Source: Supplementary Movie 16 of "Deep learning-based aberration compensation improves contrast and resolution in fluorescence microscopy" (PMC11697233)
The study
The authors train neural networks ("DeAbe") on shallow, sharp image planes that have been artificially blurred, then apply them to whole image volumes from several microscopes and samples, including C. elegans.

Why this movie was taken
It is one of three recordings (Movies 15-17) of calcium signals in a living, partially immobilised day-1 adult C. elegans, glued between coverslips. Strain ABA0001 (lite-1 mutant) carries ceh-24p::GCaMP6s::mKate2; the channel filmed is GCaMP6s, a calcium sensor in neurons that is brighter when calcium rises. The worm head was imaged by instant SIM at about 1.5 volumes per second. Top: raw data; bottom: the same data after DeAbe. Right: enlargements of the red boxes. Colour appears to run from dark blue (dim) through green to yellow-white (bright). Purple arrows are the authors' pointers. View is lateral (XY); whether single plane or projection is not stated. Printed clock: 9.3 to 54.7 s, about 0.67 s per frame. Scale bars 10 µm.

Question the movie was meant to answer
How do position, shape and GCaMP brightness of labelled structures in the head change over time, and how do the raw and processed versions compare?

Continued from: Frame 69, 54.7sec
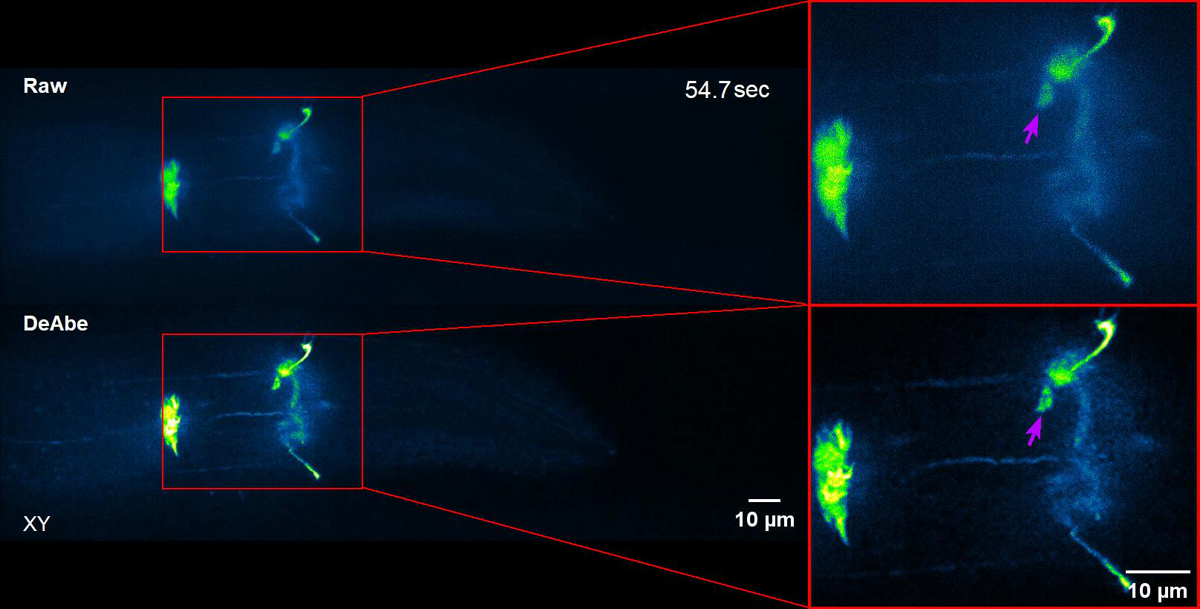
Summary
In other work, ceh-24 marks SIA, SIB and ventral SMD neurons (PMC5384828), which contribute to movement and posture, and GCaMP6s brightens as calcium enters them. Here the glued worm kept moving, probably through alternating contraction of opposed head muscles. It reached forward by 12.0 s, pulled back by 14.0 s, swung its tip until 20.0 s and straightened by 21.3 s. A strong retraction (25.3-26.7 s), two rapid bend cycles (28.0-31.3 s) and a sustained curl preceded a still pause (34.7-36.7 s). Another reach at 40.0 s led to repeated curling at 42.0-48.7 s and a last reach by 54.7 s.

m8 and the nerve ring slid along the head, often by 5-10 µm, while the outer ends of the lateral processes followed poorly and their shafts folded or straightened. Labelled neurons on both sides and the ring brightened together in two long episodes, about 12.0-24.7 s and 40.7-51.4 s, and were dim before, between and after. m8 showed no matching change.

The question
The movie answers this partly. Position and shape are clear: m8 and the ring shift, and the ring and its processes repeatedly rearrange (9.3, 21.3, 36.0, 42.0 s). In raw data, summed neuronal signal averages about 1.7 times higher in the two episodes than outside them, and the cells opposite the bright group nearly double, while m8 differs by about 1%. The signal does not follow bend direction. Both rises begin as the head and ring reach forward. Changes in tilt and sharpness accompany the episodes, so roll or depth probably contributes, but the order of events favours shared calcium changes: the second rise starts while the central process is still clear, and the fall at 25.3 s comes while it is still faint. Only GCaMP6s is shown, so this is not proof. Raw and DeAbe agree on the main structures and movements. DeAbe separates ring strands and raises the contrast of fine processes (21.3, 42.0 s), but without an independent sharp reference, its finest beading and its intensity accuracy remain untested.

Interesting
1. The lateral processes seem anchored near the body wall while the ring slides, so these neurites must tolerate repeated bending and stretching. I am fairly confident of the relative motion, less so of the anchoring. Labelling body-wall muscle, hypodermis and neurites together, then tracking them in 3D, would test it.

2. Neurons on both sides rise and fall together for 11-13 s, through many bends. Shared calcium is my preferred, moderately confident reading; in larvae the four SIA neurons also peak simultaneously (PMC5384828). In the longer recording, Supplementary Movie 15, ring and central process are bright together at 0 s, and the neurons dim by 5.3 s and then recover, so neither one fixed roll position nor bleaching explains everything. Simultaneous GCaMP6s/mKate2 ratios, tracked per cell in 3D, would test it.

3. m8 alternates between a smooth lens (20.0, 41.4 s) and a broad, fingered front (24.7-25.3 s). Persistence across volumes makes real folding moderately likely, perhaps from contraction or compression against the intestine; tilt remains possible. Faster volumes with a membrane marker, ratiometric calcium and pharyngeal muscle silencing would distinguish these.

